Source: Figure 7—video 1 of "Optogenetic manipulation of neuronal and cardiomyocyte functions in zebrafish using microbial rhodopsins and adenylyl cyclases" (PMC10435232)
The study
The authors express light-sensitive microbial proteins in chosen cells of living zebrafish larvae, illuminate those cells, and test what happens to behaviour or heartbeat.

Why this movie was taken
It is one example trial for bPAC, a bacterial enzyme that makes cAMP when lit by blue light. A 3-day-old larva, Tg(vsx2:GAL4FF);Tg(UAS-hsp70l:bPAC-MT-T2A-tDimer, myl7:mCherry), carries Myc-tagged bPAC (label bPAC-MT) in hindbrain reticulospinal V2a neurons, a cell group linked to locomotion. The larva is embedded in agarose with the agarose around the tail cut away. The hindbrain gets 470 nm light for 500 ms (0.4 mW/mm² in the methods); a blue circle marks the light. Single greyscale panel, infrared camera (67 fps in the methods); brightness does not report bPAC or cAMP. The printed clock runs from -2.000 s to 4.733 s; time 0 is presumably light onset, as in the paper's traces. No scale given.

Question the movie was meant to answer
Does the tail move during the recording, and if so, when relative to the light, how far and for how long?

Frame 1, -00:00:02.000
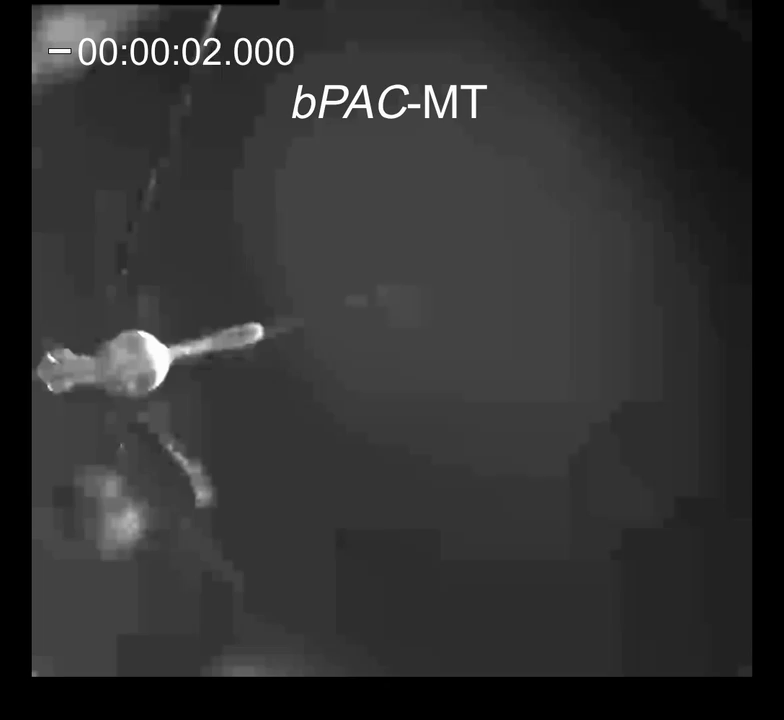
The system is the descending motor pathway of a 3-day-old zebrafish larva, with the light-activated enzyme bPAC placed in its hindbrain reticulospinal V2a neurons. In zebrafish, these largely glutamatergic cells send axons down the spinal cord and excite circuits that drive motor neurons; alternating contraction of left and right trunk muscle then bends the tail from side to side. Blue light should make bPAC convert ATP to cAMP in the V2a neurons. Because cAMP is a second messenger and not an ion current, it would probably have to change excitability through channels or kinases such as PKA, so any movement may lag the flash and outlast it. The tail is the readout: neither cAMP nor neuronal firing is visible here.

Two seconds before presumed light onset, no stimulation circle is present and the larva appears to be at rest. The broader front of the body is held in agarose, while the slender tail projects into the cut-away space, nearly straight and only slightly oblique to the body, with no bend of the kind a swimming stroke would produce. A single frame cannot prove stillness, and the slight angle may simply reflect mounting, so this posture serves as the baseline for judging later spontaneous or light-linked movement.

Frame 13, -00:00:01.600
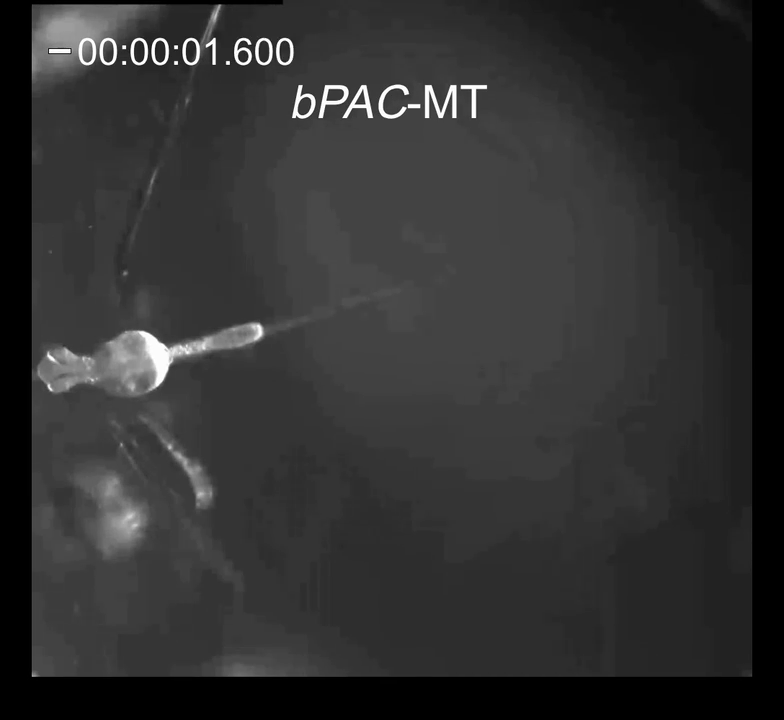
The locomotor circuit stays quiet: over these 0.4 s of pre-stimulus time, the trunk and tail hold the same line with no left-right bending. In other work, a zebrafish tail beat takes roughly 25–50 ms, and at 2–3 days swimming comes as infrequent episodes lasting up to seconds, with the shorter bouts of a few hundred milliseconds emerging at 4–5 days (PMC7029186). An episode in progress should therefore have shown here. The V2a neurons are probably not delivering enough descending drive to recruit trunk muscle. Any cAMP that bPAC makes in the dark is not driving visible swimming in this interval, though smaller changes in cAMP or firing would go unseen.

The bright rod behind the rounded yolk is likely the yolk-extension region, and the translucent tail continues well beyond it as a thin, straight line. That line emerges as the video compression clears, so it is not extension or movement. This full resting posture is the baseline for measuring a later bend.

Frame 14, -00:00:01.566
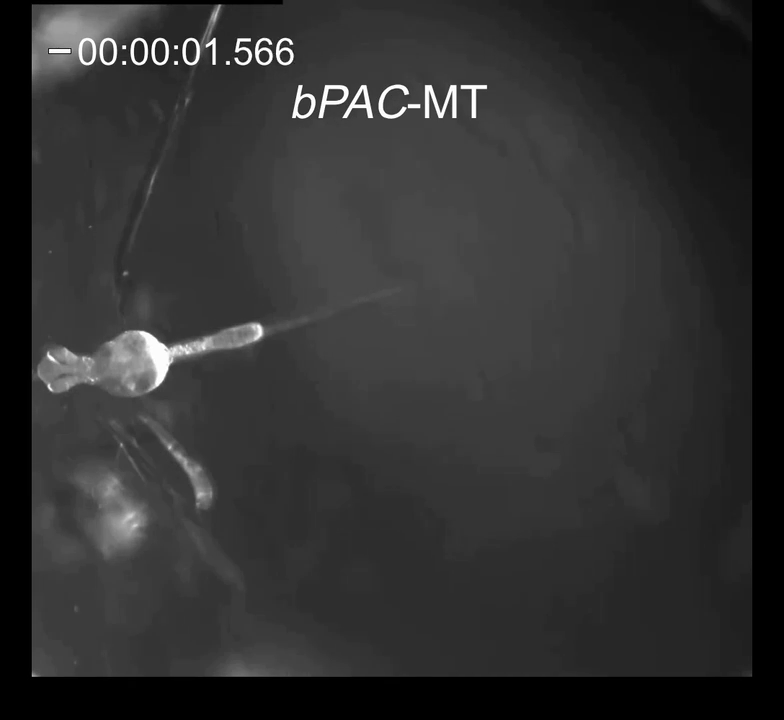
The larva remains at rest, with no visible motor output from the trunk over these 34 ms and no stimulation circle yet. The tail keeps the same straight line from the yolk extension to its faint far end, and its clearer outline here is video compression settling, not movement.

In larval zebrafish, 34 ms is roughly the length of one swimming tail-beat cycle, so two frames this far apart could in principle catch a beating tail at the same phase. A swimming tail carries a bending wave along its length, however, and this one is straight in both frames, which favours true rest. The spinal motor circuits are therefore probably not driving rhythmic muscle contraction. Quiet muscle does not mean silent V2a neurons, since firing too weak to recruit motor neurons would leave the tail just as still.

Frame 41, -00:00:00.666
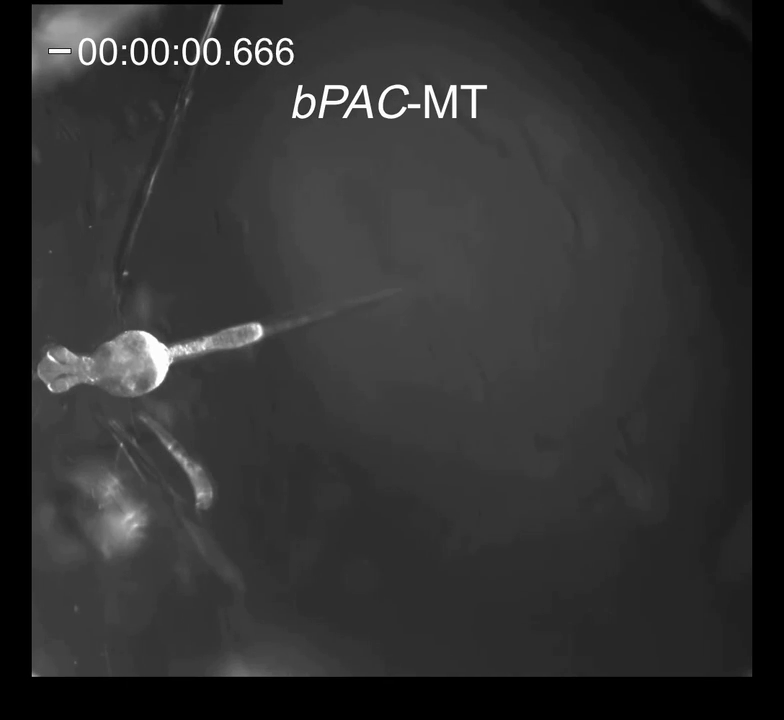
The larva's locomotor system stays at rest for another 0.9 s, still before any stimulation circle appears. The trunk and tail keep the same straight line throughout, with no bend starting, travelling toward the tail tip or relaxing. The far tail looks only slightly crisper, as the video compression settles.

This brings the quiet baseline to about 1.3 s. The stillness is not surprising in itself: in other work, larvae at 2–3 days swim in infrequent episodes that can last seconds once begun (PMC7029186), so a pause of this length is ordinary. Having bPAC in the V2a neurons is not keeping the tail in continuous motion before illumination, although this cannot show that the enzyme has no dark activity; in fruit fly larvae, bPAC in sensory neurons can alter behaviour even in the dark (PMC8522238). A bend soon after the light would stand out against this baseline, but one quiet trial cannot rule out a chance spontaneous bout.

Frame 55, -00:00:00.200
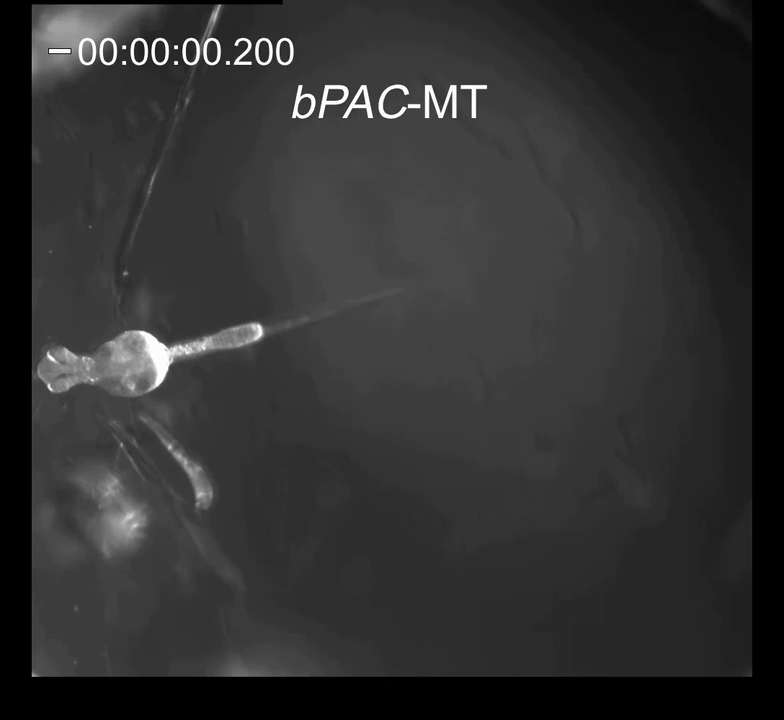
The larva's motor system remains at rest up to 0.2 s before presumed light onset. The trunk and tail keep the same straight line throughout this 0.47 s, with no bend, twitch or recoil, and no stimulation circle has appeared. The quiet baseline now spans 1.8 s, so no visible swim bout is already under way that could carry over into the light period.

The infrared light used for filming should not itself switch on bPAC: the enzyme senses light through a flavin in its BLUF domain, which absorbs blue light but essentially no infrared. Before the flash, cAMP in the V2a neurons is therefore probably set by the cells' own cyclases and phosphodiesterases, plus any dark activity of bPAC. The still tail fits that state, but it cannot measure the cAMP level.

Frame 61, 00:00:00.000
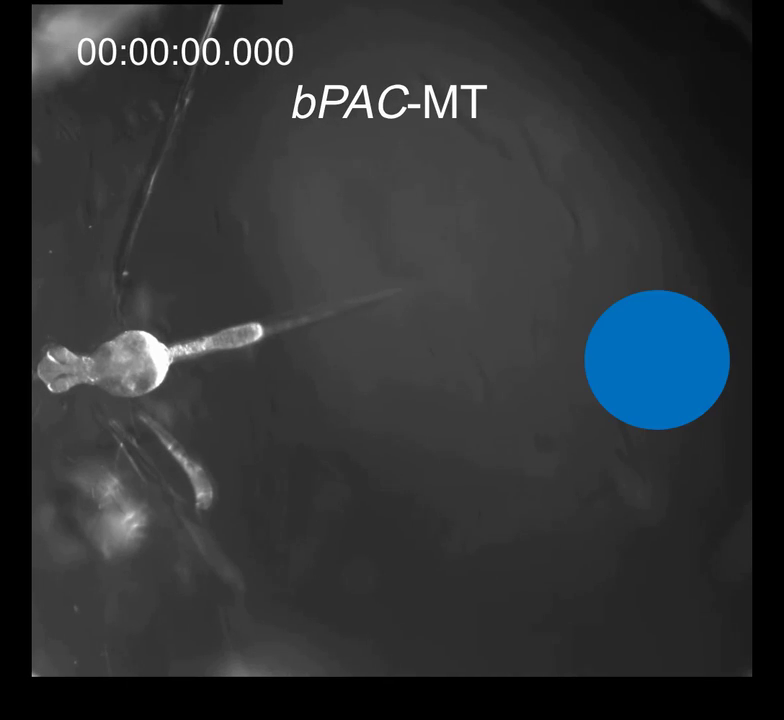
Illumination of the hindbrain begins now: the stimulation circle first appears at clock zero, which confirms that time 0 is light onset. The circle is an added marker beside the fish and does not show where the light lands. In the reticulospinal V2a neurons, bPAC should be starting to absorb 470 nm light through its flavin, and the resulting shift in the BLUF domain is passed to the attached cyclase domain, which then makes cAMP from ATP.

The motor system has not yet responded. The trunk and tail stay straight through the last 0.2 s and into this first lit frame, so no visible bout was starting just before the flash. Stillness at onset says nothing about whether bPAC works: cAMP must first build up and alter V2a excitability, and that drive must then reach the spinal cord and muscle. Any bend from here can be timed directly against the light.

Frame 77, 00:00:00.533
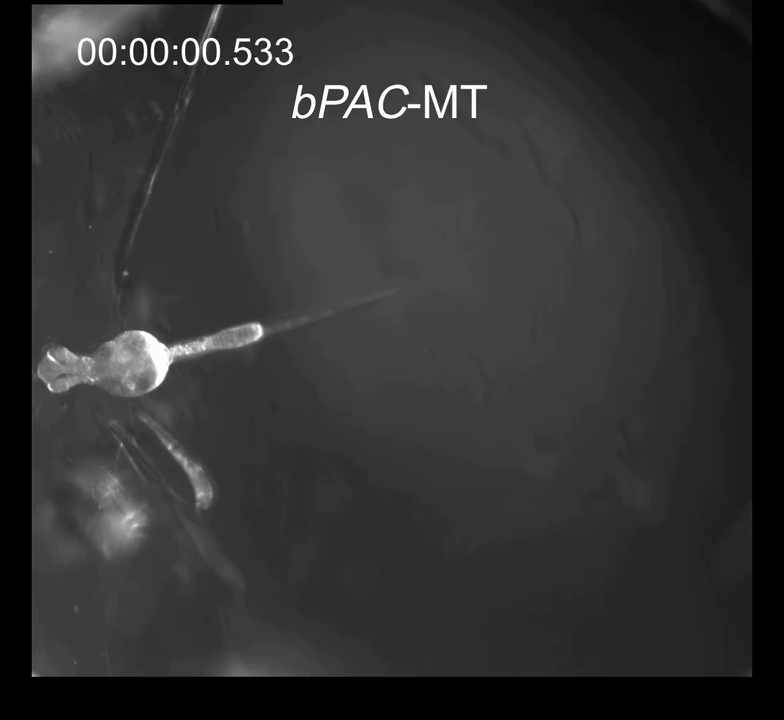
The reticulospinal V2a neurons have now received the whole light pulse, yet the larva's trunk muscles have not visibly responded. The stimulation circle is still present at 0.433 s and gone by 0.533 s, matching the stated 500 ms pulse, and the tail holds its straight resting line at every moment examined. A single flick between those moments could be missed, but a sustained bout is unlikely.

This weighs against a rapid response such as a light-evoked startle. It also differs from light-gated cation channels, which depolarise neurons directly and can act within milliseconds. With bPAC, cAMP probably has to accumulate and then act through PKA or cAMP-sensitive channels before V2a firing can recruit the spinal circuits.

The end of the light need not end the stimulus: in other work, bPAC stays active for seconds to tens of seconds in the dark, so cAMP may still be rising. A delayed bend therefore remains possible, as does no response in this trial.

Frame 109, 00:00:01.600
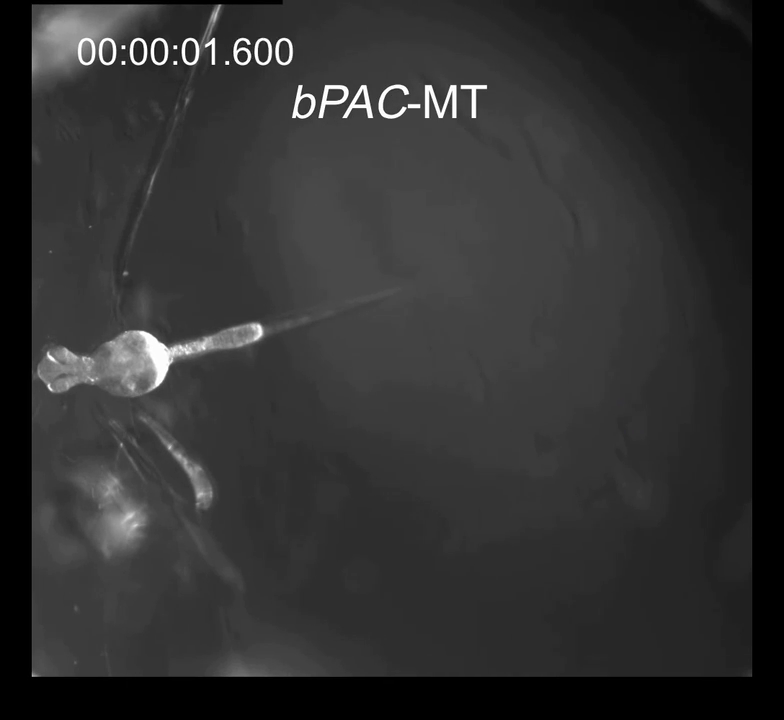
The larva's motor output stays silent 1.6 s after light onset and 1.1 s after the pulse ended. The trunk and tail keep their straight resting line at every moment examined, about 0.2 s apart, so a sustained bout is unlikely, though a brief single flick could have been missed.

The end of the light has therefore drawn no visible reaction either, such as the turn that a sudden loss of light can trigger in older larvae. If bPAC is working in the V2a neurons, their cAMP level now probably reflects a balance between slowly decaying bPAC activity and breakdown by phosphodiesterases. Either cAMP or its downstream effect on excitability may still be below what is needed to recruit the spinal circuits, or this trial may yield no response. The still tail cannot separate these, but any bPAC-driven movement would now have to lag the light by more than a second.

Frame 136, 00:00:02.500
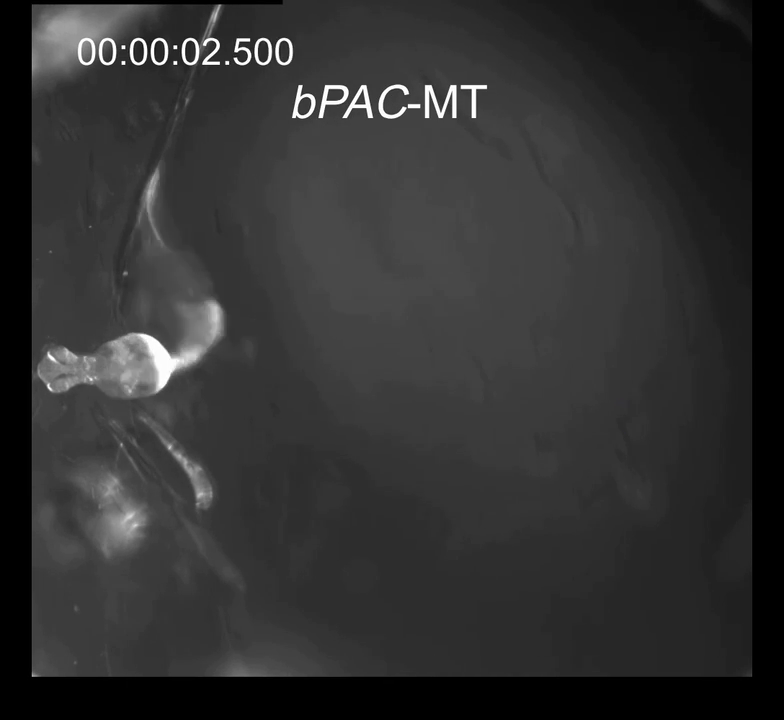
The larva's motor system has now switched from rest to a strong contraction: the tail is thrown to one side, curling until its far part lies roughly at right angles to the resting line, close to the edge of the cut agarose. Trunk muscle on the inside of the bend is presumably shortening. The tail base just behind the yolk is displaced slightly the opposite way and pushes the yolk with it, while the agarose holds the head; this could be recoil from the bend or contraction of opposite-side muscle further forward. The tail is still straight at 2.466 s, so the whole bend forms within about 33 ms, 2.47–2.50 s after light onset and just under 2 s after the light ended.

This abrupt start after a long silence would fit cAMP signalling raising V2a excitability until descending drive recruits the spinal circuits, a threshold effect rather than a gradual one. The delay fits second-messenger action better than direct depolarisation: in other work on the same cells, a channelrhodopsin moved the tail after about 0.06 s, but a Gq-coupled rhodopsin only after about 3 s (PMC10435233). A chance spontaneous bout remains possible in one trial. A single bend cannot yet distinguish a one-sided turn from the first stroke of rhythmic swimming.

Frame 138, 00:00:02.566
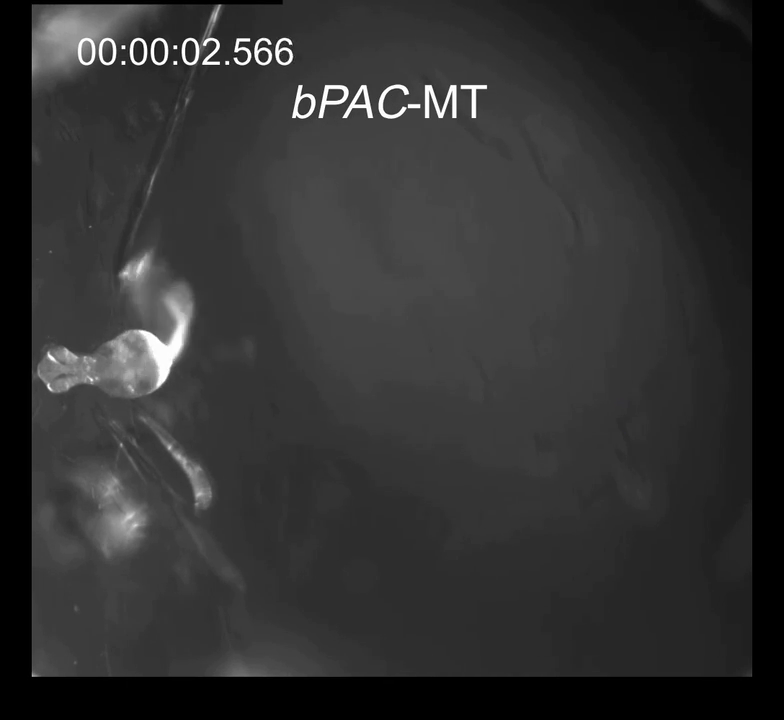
The trunk muscle on one side is now bending the tail even more strongly. Over 66 ms, the tail base turns more steeply away from the resting line, and the tail goes from reaching far along the agarose edge to a tight hook, its far end curled back beside the yolk. Midway, the far tail is a faint, wide smear reaching away from the agarose edge, so it probably swung partly outward before curling in again rather than simply holding one bend. The head and yolk stay almost fixed in the agarose.

The spinal circuits are therefore still strongly recruited about 2 s after the light ended. In other work, a startle C-bend forms within roughly 10–20 ms, so this longer, changing bend looks less like a single startle stroke and more like a strong turn or struggle. No bend to the opposite side is visible, but at 33 ms sampling a quick crossing could be missed, so left-right alternation remains unproven.

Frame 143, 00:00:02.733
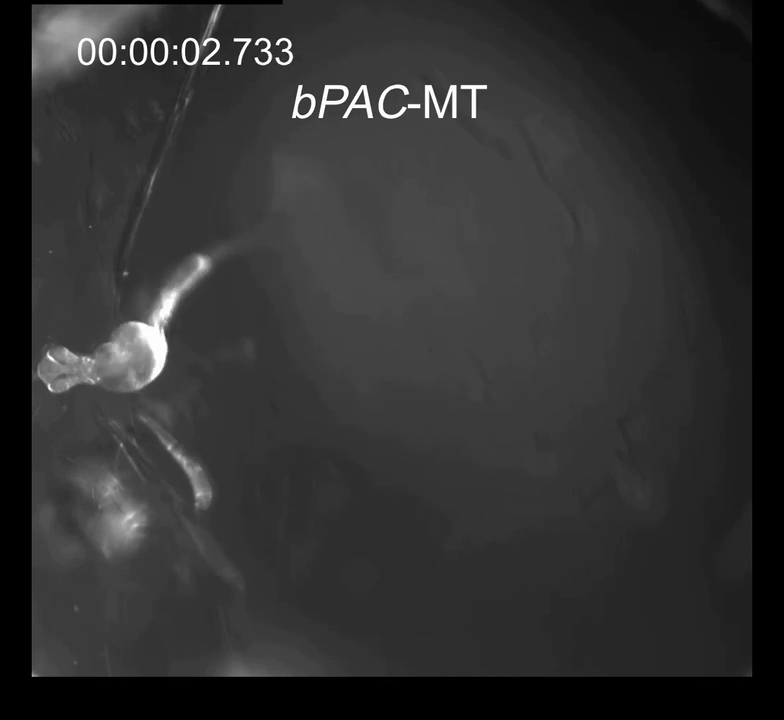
The spinal motor circuits are now producing repeated strokes rather than one held bend. The tail stays hooked at 2.600 s, uncurls outward by 2.633 s, is tightly hooked again at 2.666 s, and reopens by 2.700 s. Each switch takes about 33 ms or less, so trunk muscle is probably being re-excited in bursts, and faster beats could be missed at this sampling.

The strokes remain biased to one side: even when uncurled, the tail base does not visibly cross the resting line. At 2.733 s, however, the far tail curves gently the opposite way from the base. Opposite-side muscle contracting along a travelling wave could cause this, but so could water drag or recoil. The yolk is also tugged slightly toward the bend, showing how strongly the trunk pulls against the agarose.

This favours vigorous, asymmetric swimming or struggling over a single turn. V2a drive may be sustaining it well over 2 s after the light ended, though a spontaneous bout remains possible.

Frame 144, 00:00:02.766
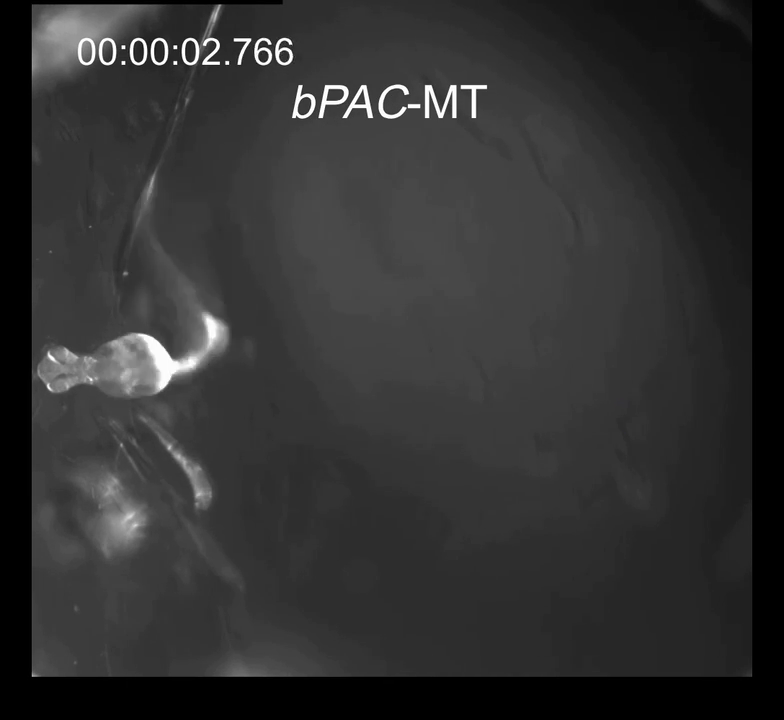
The spinal circuits are now swinging the front and back of the tail in opposite directions. Over these 33 ms the tail base crosses its resting line to the side opposite the strong bends, by roughly a quarter of the yolk's width, while a sharp bend to the original side now sits near the end of the yolk extension and the far tail sweeps back to the agarose edge. The yolk, tugged toward the bend a moment ago, is carried slightly past its resting position the other way.

A base that reverses while the tail behind it bends fits contraction passing from head to tail, with left and right muscle active at different levels of the trunk, as spinal circuits produce in larval swimming. The crossing makes left-right alternation more likely, but the base could also be recoiling from the strong bend behind it, water drag on a reversing tail could add to the lag, and a whole beat could fit between these frames.

The movement has now lasted at least 0.27 s, so motor drive is continuing about 2.3 s after the light ended. Persistent cAMP signalling in the V2a neurons could sustain it, but this duration is also normal for a spontaneous bout.

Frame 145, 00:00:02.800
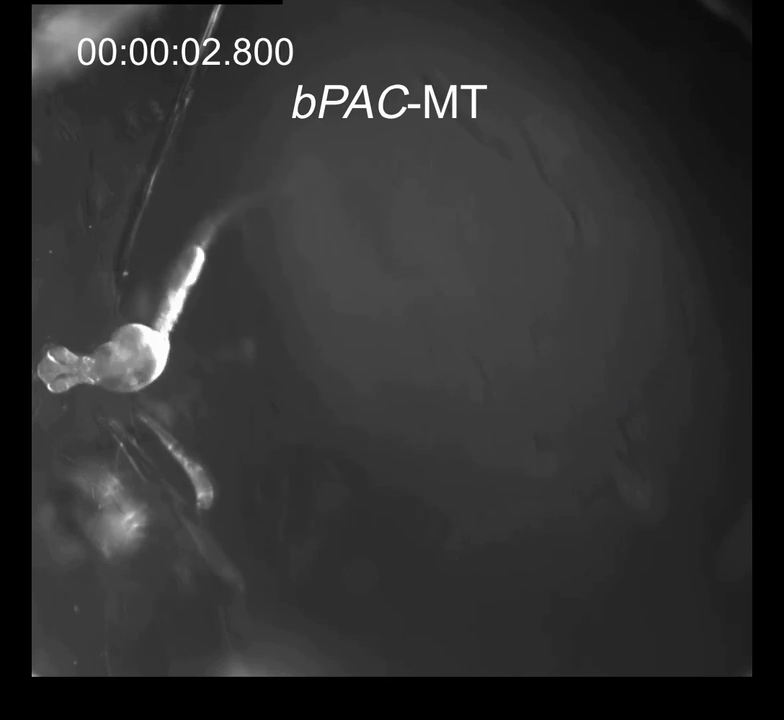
The trunk muscles have re-bent the tail base within 33 ms, carrying it back across its resting line. It now rises steeply from the yolk to the original side, and the yolk is tugged that way again. Behind the nearly straight yolk-extension region, the faint far tail curves the opposite way, so the body forms a shallow S. Water drag on the fast-moving tail could produce that reverse curve, as could opposite-side muscle contracting further back.

This posture resembles the one at 2.733 s, which suggests a repeating stroke of about 66 ms, or 15 per second. That is at the limit of 33 ms sampling, so the true rate could be higher. The bend's shift from mid-tail to base could be a fresh stroke starting at the front, or a wave travelling headward, as described in larval struggling. The direction of wave travel is therefore not secure.

Motor drive persists 2.3 s after the light ended. The swing of the base is larger toward the original side, but it now alternates about the resting line in opposite phase to the far tail.

